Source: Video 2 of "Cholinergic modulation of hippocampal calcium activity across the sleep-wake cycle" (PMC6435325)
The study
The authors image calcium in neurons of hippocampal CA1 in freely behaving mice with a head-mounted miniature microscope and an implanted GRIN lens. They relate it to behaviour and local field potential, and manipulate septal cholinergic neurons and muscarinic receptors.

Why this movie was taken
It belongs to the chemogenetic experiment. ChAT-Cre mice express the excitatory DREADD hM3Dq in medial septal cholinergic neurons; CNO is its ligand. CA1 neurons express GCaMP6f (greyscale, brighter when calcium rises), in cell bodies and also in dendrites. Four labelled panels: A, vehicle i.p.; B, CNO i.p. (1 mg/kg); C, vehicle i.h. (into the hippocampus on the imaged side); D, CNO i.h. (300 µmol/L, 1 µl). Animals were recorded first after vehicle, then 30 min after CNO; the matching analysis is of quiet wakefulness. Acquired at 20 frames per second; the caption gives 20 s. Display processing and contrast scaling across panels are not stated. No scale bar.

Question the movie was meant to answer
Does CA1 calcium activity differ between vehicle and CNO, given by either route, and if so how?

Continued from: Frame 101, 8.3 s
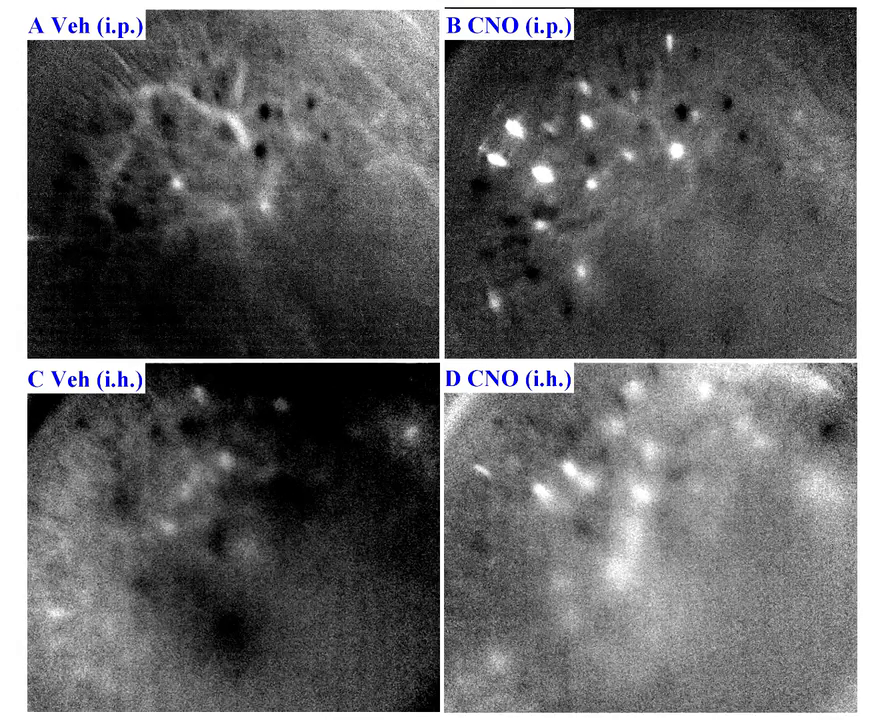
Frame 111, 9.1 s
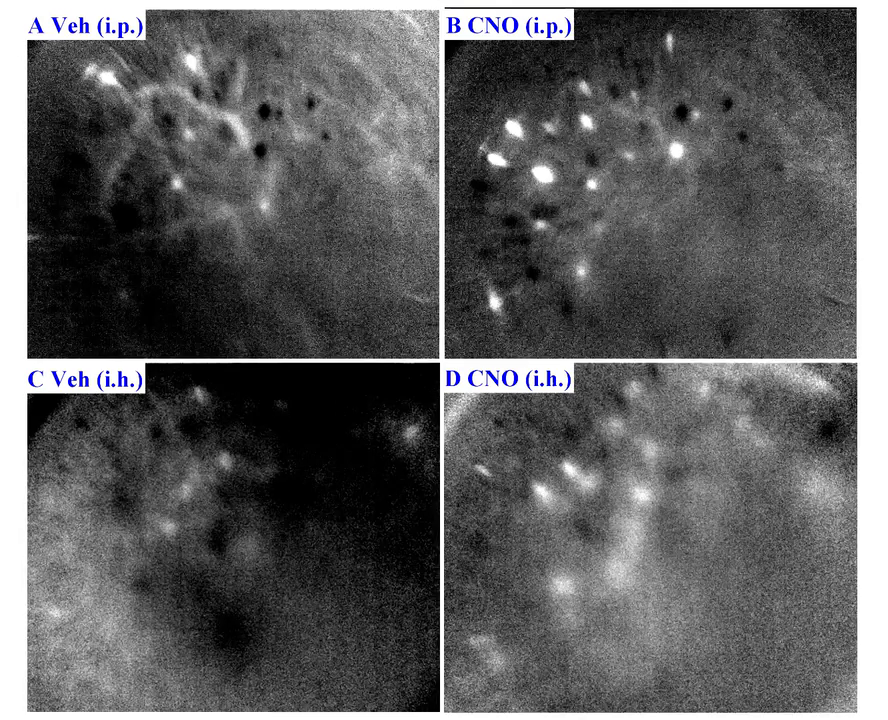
Vehicle-treated CA1 can also drive strong, near-synchronous calcium entry. Under i.p. vehicle, four somata begin to load in the same quarter second near 8.6 s: one at the upper edge, a more peripheral one that becomes intensely bright by 8.8 s, the cell touching it, and a fourth inside the curve of the process. Such coincident onsets suggest bursts from shared input. The touching cell was active on its own at the start of the movie, so the elongated peripheral signal comes at least partly from two cells and needs no dendrite. The peripheral cell's matching site after i.p. CNO is dark now but was a loaded soma at 0.0 s, so the same neuron can be active in either condition.

In the i.p. CNO field, the core stays loaded and the re-firing lowest soma brightens further, while the cell that loaded near 7.0 s almost fades.

After local CNO, the uncertain spot below the pair brightens steadily as its surroundings dim by 9.1 s, confirming real calcium entry. The upper-edge somata fade, probably clearing calcium. Under i.h. vehicle, one upper-edge spot nearly disappears, without clear new recruitment.

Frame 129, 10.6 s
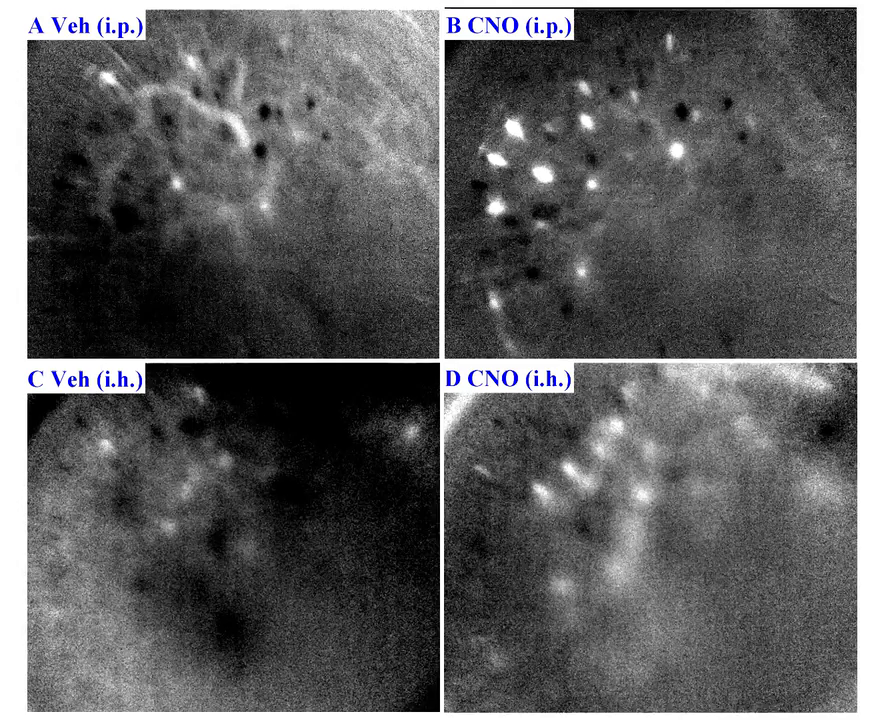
After CNO by either route, CA1 recruits fresh cells as recently active ones quieten. In the i.p. CNO cluster, a soma dark at 9.1 s emerges by about 9.6 s and climbs to the core cells' brightness by 10.6 s, probably through repeated spikes outpacing clearance. The soma from the dark patch is fading. The lowest soma also shrinks, yet a thin process next to it becomes clearer over the same second. Their opposite changes suggest calcium in a separate elongated cell or dendrite rather than spread from that soma.

After local CNO, two adjacent somata beside the compact pair strengthen together from about 9.8 s, perhaps through shared input. The cell below the pair decays after 9.3 s, so its transient is ending, and the pair holds.

Under i.p. vehicle, the four cells that loaded together part company. The cell touching the peripheral soma and the one inside the curve lose more than half their signal in 1.5 s. The upper-edge soma declines only partly, and the peripheral one stays intensely bright, so vehicle cells too can remain loaded beyond a single short transient. Under i.h. vehicle, a previously dark site becomes a bright soma by 10.6 s as other spots dim, so vehicle CA1 also rotates its active cells, but fewer stay loaded.

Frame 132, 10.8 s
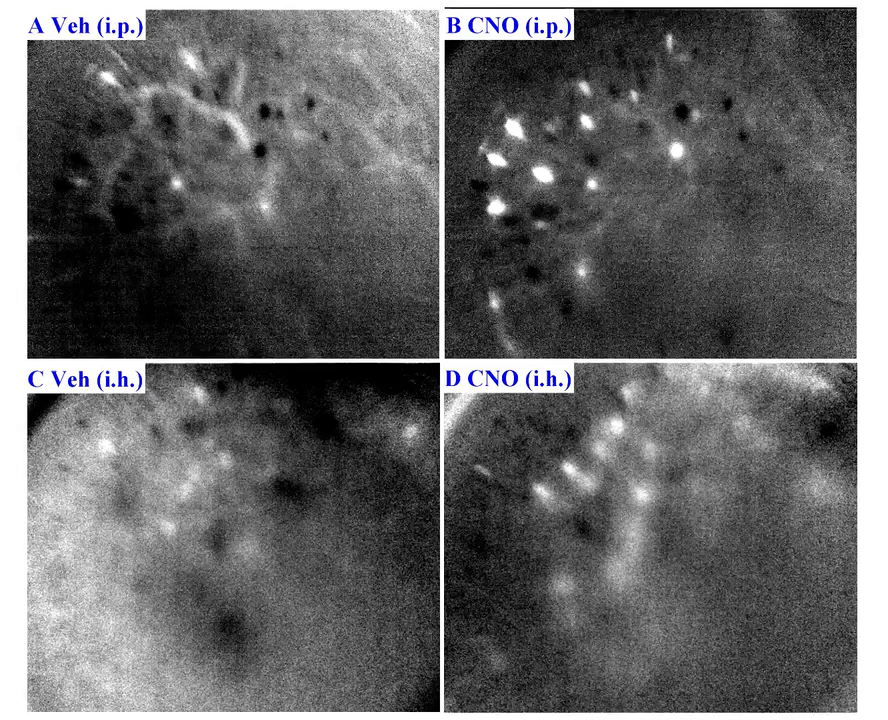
Under i.p. vehicle, the CA1 neurons at the upper edge are sustaining their calcium rather than starting a new event. The two somata differ little from 10.6 s beyond a small general rise in background, so there is no clear sign that either has fired afresh. A faint spot strengthens among the dark patches on the outer side of the field; its contrast doubles in a quarter second, which fits local calcium entry, but it is too recent to call a transient.

Under i.h. vehicle, almost the whole field brightens together, including cell-poor areas. That favours a change in display, focus or illumination over mass firing, although a neuropil contribution cannot be excluded. The soma recruited by 10.6 s stays visible, with no clear new one.

After i.p. CNO, the core somata stay loaded. After local CNO, the compact pair and its neighbours persist but dim slightly, probably through some calcium clearance plus a small background drop.

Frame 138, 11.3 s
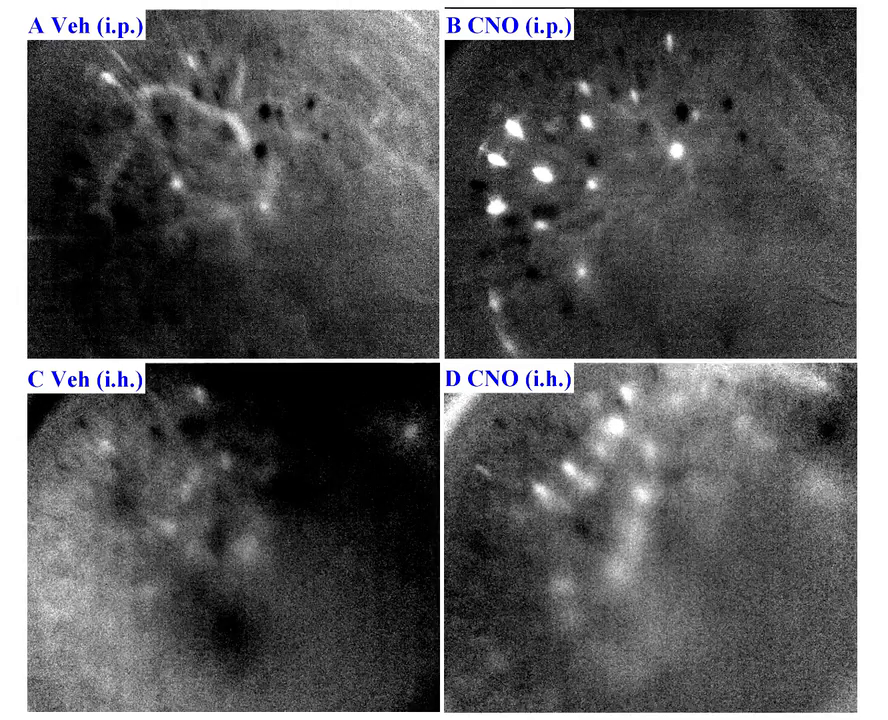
After CNO by either route, CA1 continues to recruit individual cells, while the active vehicle cells quieten. In the i.p. CNO field, the soma at the edge of the dark patch, the same one that loaded near 5 to 6 s and then faded by half, is clearly brighter by 11.3 s. It is therefore firing again before its first signal has cleared. The core somata hold. The thin process near the lowest soma keeps strengthening as that soma dims, supporting calcium in a separate cell or dendrite over a momentary focus shift.

After local CNO, a soma near the upper edge strengthens progressively and its neighbour also rises. The background brightens slightly, but the compact pair does not rise to match, so local firing probably contributes.

Under i.p. vehicle, both upper-edge somata decline a little within half a second, probably clearing calcium as the background dims too, and the spot among the dark patches fades, so it was brief. Under i.h. vehicle, the field-wide brightening reverses, even in cell-poor areas, supporting a display or focus change. One diffuse patch holds against this darkening, possibly an active out-of-focus cell, and a formerly dark site begins to brighten.

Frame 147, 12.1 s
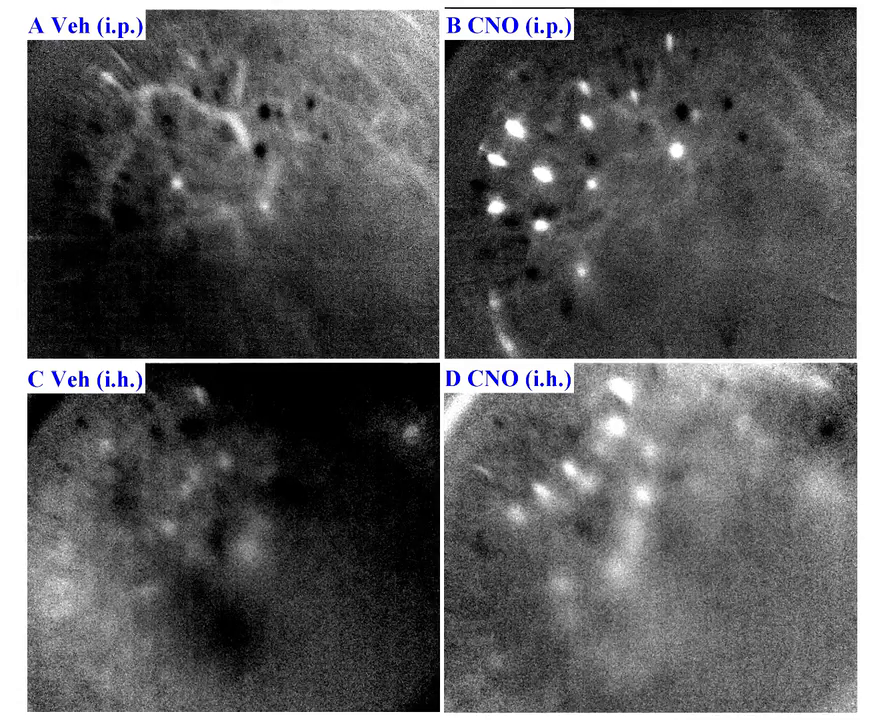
After local CNO, CA1 neurons add calcium one after another. The more peripheral soma at the upper edge grows sharply brighter and larger between 11.6 and 11.8 s and holds, as expected for a strong spike burst, while its already bright neighbour changes little. A soma on the outer side of the compact pair emerges faintly by 11.6 s and strengthens through 12.1 s. The background also brightens, but the pair does not rise with it, so these are probably cell-specific events.

After i.p. CNO, the re-firing soma at the dark patch loads further by 11.8 s as the core holds. The lowest soma dims while the thin process beside it is still brightening, so the process probably belongs to another cell.

Under i.p. vehicle, both upper-edge somata keep fading. One is almost at background, but the peripheral one, loaded for over 3 s, still holds much of its signal. Under i.h. vehicle, the diffuse patch again holds as its surroundings darken, supporting an active out-of-focus cell, and the formerly dark site stands out by 11.6 s before weakening, a brief neuronal event.

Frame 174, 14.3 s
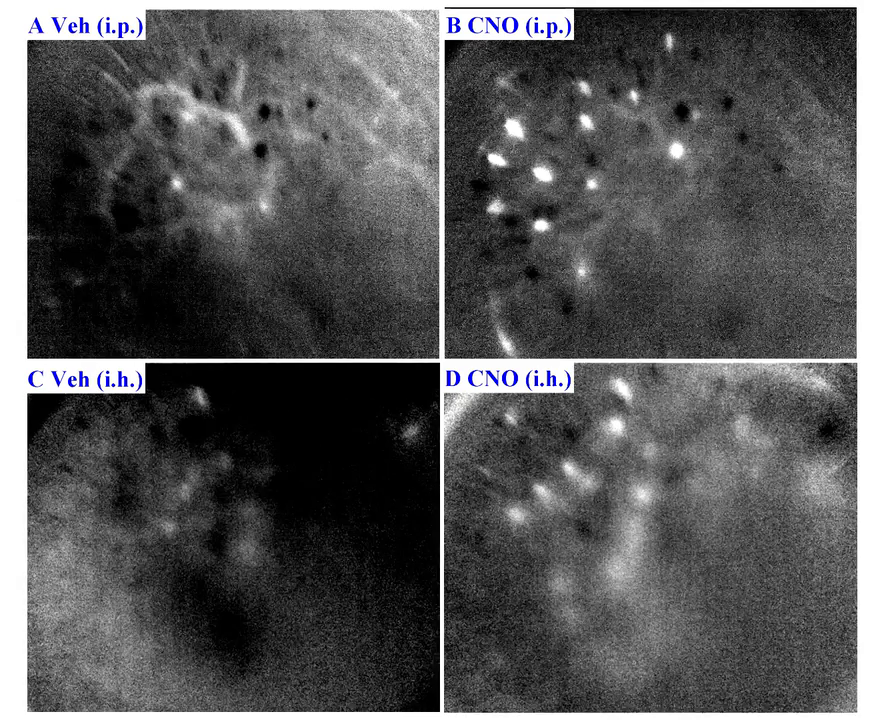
After CNO by either route, CA1 keeps exchanging briefly active cells while others stay loaded. With local CNO, a soma on the outer side of the field, dark at 12.4 s, is bright by 12.8 s, stays bright for about a second, and is small and dim by 14.3 s. This fits spike-driven calcium entry followed by clearance. The soma at the upper edge also shrinks late, partly with a background drop, while the pair holds.

In the i.p. CNO cluster, the core somata persist, while the cell recruited near 9.6 s shrinks by 14.3 s as a faint soma appears at the upper side of the field. The cells that leave are therefore still mostly recent recruits.

Under i.p. vehicle, a peripheral cell appears by 12.8 s and fades within about a second, as the last upper-edge soma clears. By 14.0 s a spot emerges beside the curved process and a diffuse patch brightens, perhaps the start of new activity. Under i.h. vehicle, most spots and the diffuse patch fade with the background, but the upper-edge soma strengthens from about 13.6 s against that darkening, so it is taking up calcium.

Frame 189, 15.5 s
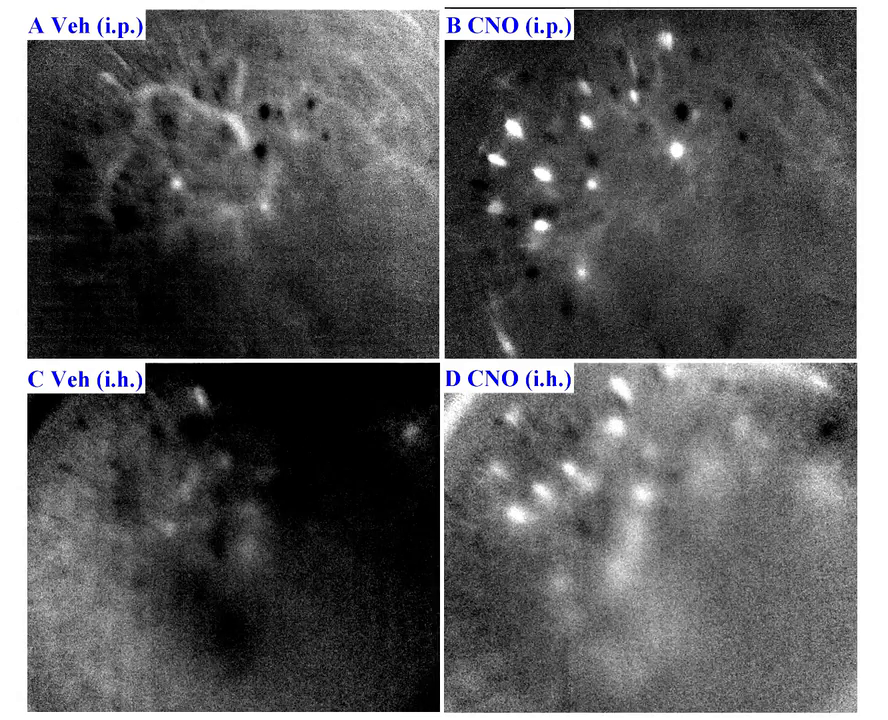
After CNO by either route, CA1 neurons again start separate calcium events while others stay loaded. With local CNO, a soma next to the outermost cell of the row beside the pair is barely visible until 15.4 s and distinct by 15.5 s, as that outermost cell also grows brighter. The background rises too, but the pair changes less, so spike-driven calcium entry probably contributes; shared input is possible.

After i.p. CNO, the most peripheral upper-edge soma enlarges by 15.5 s and a thin process appears between it and the cluster, perhaps calcium in a dendrite. Neighbouring cells do not sharpen with them, which argues against a focus shift. A diffuse patch also begins to rise beside the soma at the dark patch. Several weaker cells and the lowest soma dim, while most core somata hold.

Under i.p. vehicle, the spot beside the curved process and the diffuse patch fade, so the activity suspected at 14.3 s was not sustained. The peripheral soma that fired near 8.8 s steps up again at 14.8 s and then weakens, so vehicle neurons re-fire too. Under i.h. vehicle, the upper-edge soma peaks near 14.8 s and falls only slightly, without other clear recruitment.

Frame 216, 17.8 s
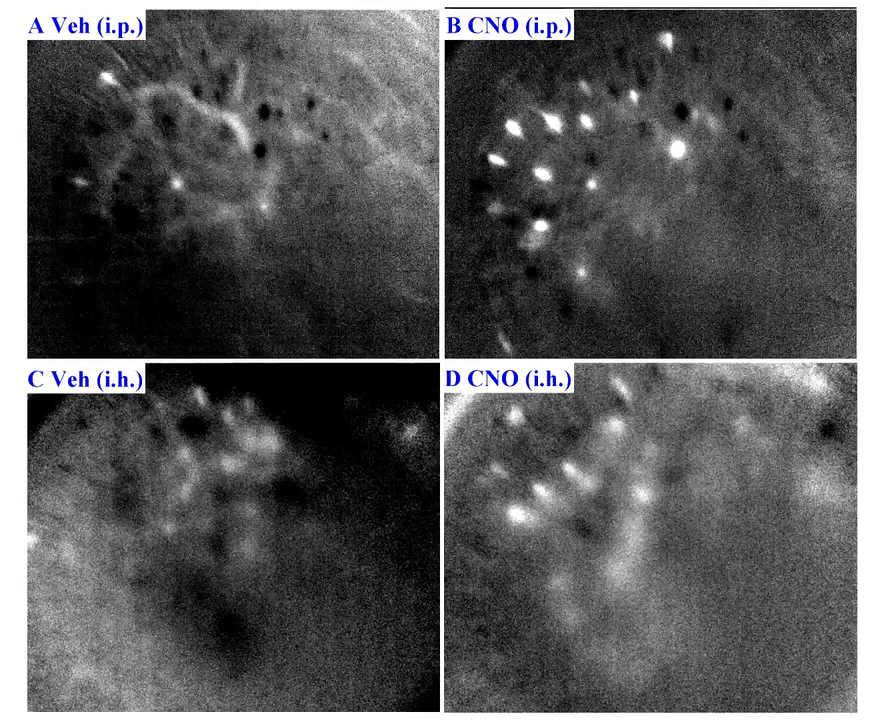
Under local vehicle, CA1 now recruits a group of neighbouring cells, the strongest collective activity this field has shown. Beyond the dark patch near the upper edge, at least four spots begin to rise between about 16.5 and 17.1 s, merge into a bright cluster by 17.4 s and largely hold at 17.8 s. The surroundings brighten less, so calcium entry probably contributes; shared input could recruit them together, though the blurred outlines may include neuropil. A compact source also flares at the lens border by 17.4 s.

Under i.p. vehicle, the peripheral soma at the outer end of the curved process, the one that fired near 8.8 and 14.8 s, loads again by 17.0 s and holds. Another peripheral cell peaks around 16.9 s and weakens, so their activity only partly overlaps.

After i.p. CNO, the cluster soma recruited gradually in the first seconds, and since faded, loads again and is fully bright by 16.9 s, so the same neurons return. The diffuse patch beside the soma at the dark patch grows through 16.5 s. The lowest soma is nearly at background while the thin process near it fades much later, favouring two separate sources. After local CNO, the upper-edge somata dim, partly with the background, and the row beside the pair persists. Vehicle recruitment can therefore briefly rival CNO, whose distinction remains more persistently loaded cells.

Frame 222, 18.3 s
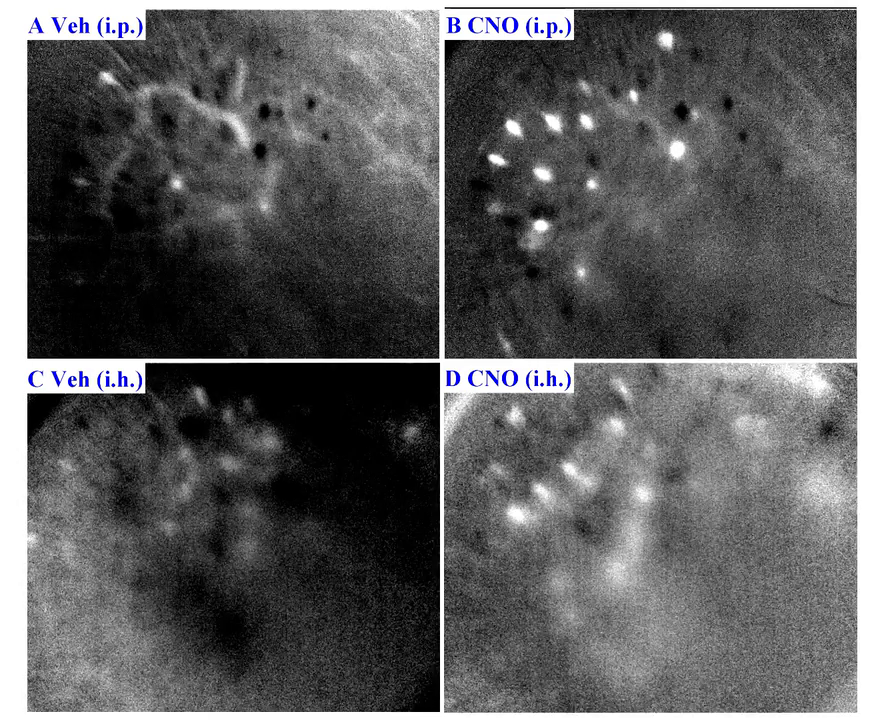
Under local vehicle, the group of CA1 neighbours recruited together is now quietening together. The cluster beyond the dark patch is clearly dimmer by 18.0 s and breaks into weaker spots by 18.3 s, keeping roughly two thirds of its peak contrast. The surroundings darken too, so the cells are probably clearing calcium after a brief shared drive. A formerly dark site on the outer side of the field brightens by 18.3 s, too recent to call a transient.

Under i.p. vehicle, the weak peripheral cell fades, but the soma at the outer end of the curved process declines only slightly and remains clearly loaded, so not all vehicle activity is short-lived.

After i.p. CNO, the core somata hold while a faint cell beside the far-side dark spots disappears, probably by clearing calcium. After local CNO, the row beside the pair persists. A diffuse patch on the far side rises steadily, perhaps an out-of-focus cell or neuropil, but the whole background brightens as well. Vehicle activity is therefore starting to subside in most cells, whereas many CNO cells remain loaded.

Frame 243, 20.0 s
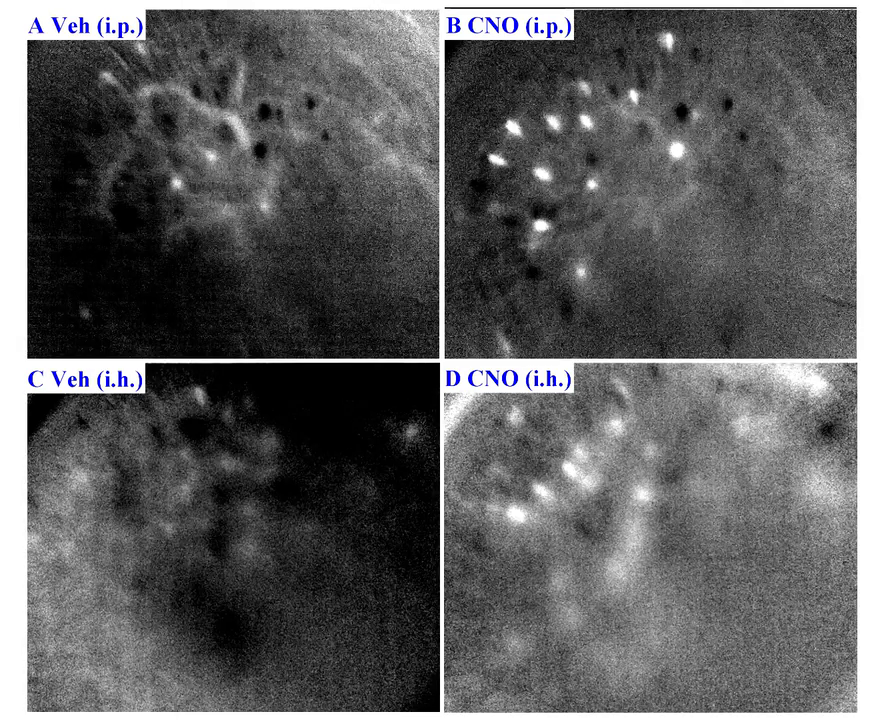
After local CNO, one more CA1 neuron fires beside the loaded pair and then begins to recover. Its soma emerges from a diffuse rise at about 18.8 s, is brightest near 19.2 to 19.4 s and is weaker by 20.0 s, fitting spike-driven calcium entry followed by clearance. The row beside it stays loaded, and a fainter cell on the outer side appears by 19.2 s and persists.

After i.p. CNO, the core somata remain clearly loaded to the end, although several have smaller bright areas than at the start, and the patch beside one soma fades. Under i.p. vehicle, a soma between the curved process and the small spots, another at the upper edge and a third at the opposite margin appear together at 19.8 to 20.0 s, perhaps through shared input. The peripheral soma that loaded near 17 s is still visible. Under i.h. vehicle, the cluster keeps fading as its lens-border source persists.

Over 20 s, about nine somata stay loaded throughout after i.p. CNO, against two small ones in the vehicle field, with a weaker difference after local treatment. New transients occur in every field, so persistence separates the conditions better than firing onsets. This fits enhanced cholinergic drive, but firing, resting calcium and display scaling remain unseparated.

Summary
CA1 neurons turn spiking into calcium entry, which GCaMP6f reports as a fast somatic rise and slower decay; isolated transients here halve in roughly 0.5 to 1.5 s. Septal acetylcholine is known from other work to raise pyramidal-cell excitability, partly through M1 closure of Kv7 potassium channels (PMC4677984), and also to recruit inhibition (PMC6582433). After i.p. CNO, about a dozen somata are calcium-loaded at 0.0 s. Two of them clear within about 4 s, and about nine remain loaded throughout. Around this core, other cells switch on and off, often more than once: the lowest soma loads by 3.8 s and again by 8.3 s, a soma that starts as a dark lobe loads near 5 to 6 s and again at 11.3 s, and a cluster soma recruited from 1.1 s returns at 16.9 s. After local CNO, a smaller row stays active while neighbours come and go. Vehicle tissue is quieter but not silent. Four somata load together at 8.6 s under i.p. vehicle. One stays intensely bright beyond 11 s, fades by about 14 s, and fires again at 14.8 and 16.9 s. A local-vehicle cluster rises from 16.5 to 17.4 s and is down by about a third by 18.3 s. The branched process in the i.p. vehicle field stays constant and is probably a vessel border or neuropil.

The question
The movie answers partly: more cells are bright at once, and for longer, after CNO by either route. The i.p. contrast is clearest, in the same field: about 14 bright compact sources at a time against 5 under vehicle, and about nine somata loaded for all 20 s against two. The i.h. contrast runs the same way (about 10 against 3), but blur and background shifts weaken it. New onsets are less different, roughly 32 against 21 for i.p. and 35 against 30 for i.h., so persistence separates the conditions better than event number. A local effect agrees with cholinergic terminals acting within the hippocampus. Vehicle panels in the companion scopolamine movie show about as many bright cells as CNO here, so baseline varies greatly between recordings. Twenty seconds, unknown scaling and fixed recording order cannot establish effect size, event rate, behavioural state or muscarinic dependence.

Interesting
1. Dark soma-sized spots can be quiet neurons. One lobe of a dark patch after i.p. CNO becomes a bright soma between 4.3 and 5.5 s, and a soma bright at 0.0 s ends darker than its surroundings. In the sleep-wake movie, a site dark during running is bright in slow wave sleep. The display is therefore probably referenced to a baseline, so dense indicator alone is a weaker explanation for cells that stay bright. Moderate confidence; test with raw fluorescence traces and the stated reference.

2. Some CNO cells hold calcium for 20 s, yet three i.p. cluster somata lose about a third of their bright area by 20.0 s while the far-side soma does not. This could mean sustained firing or a plateau that declines cell by cell. Moderate confidence, because these cells are near display saturation; test with simultaneous electrophysiology.

3. The vehicle and CNO ensembles overlap only partly. The peripheral soma active at 8.8 s under i.p. vehicle is loaded at 0.0 s after CNO, and two smaller cells are active in both, but its upper-edge partner has no bright match. Acetylcholine may shift how long cells stay active as well as which cells join. Low confidence, given the short sample; test by registering cells across repeated vehicle, CNO and DREADD-free sessions.

4. Near-synchronous events also occur under vehicle: three sites at 6.5 s, four somata at 8.6 s and three sites at 20.0 s under i.p. vehicle, and the i.h. cluster near 17 s. Shared input, perhaps during sharp-wave ripples, could explain this. Low confidence, since images update only about every quarter second; test with neuropil-corrected correlations aligned to field potentials.

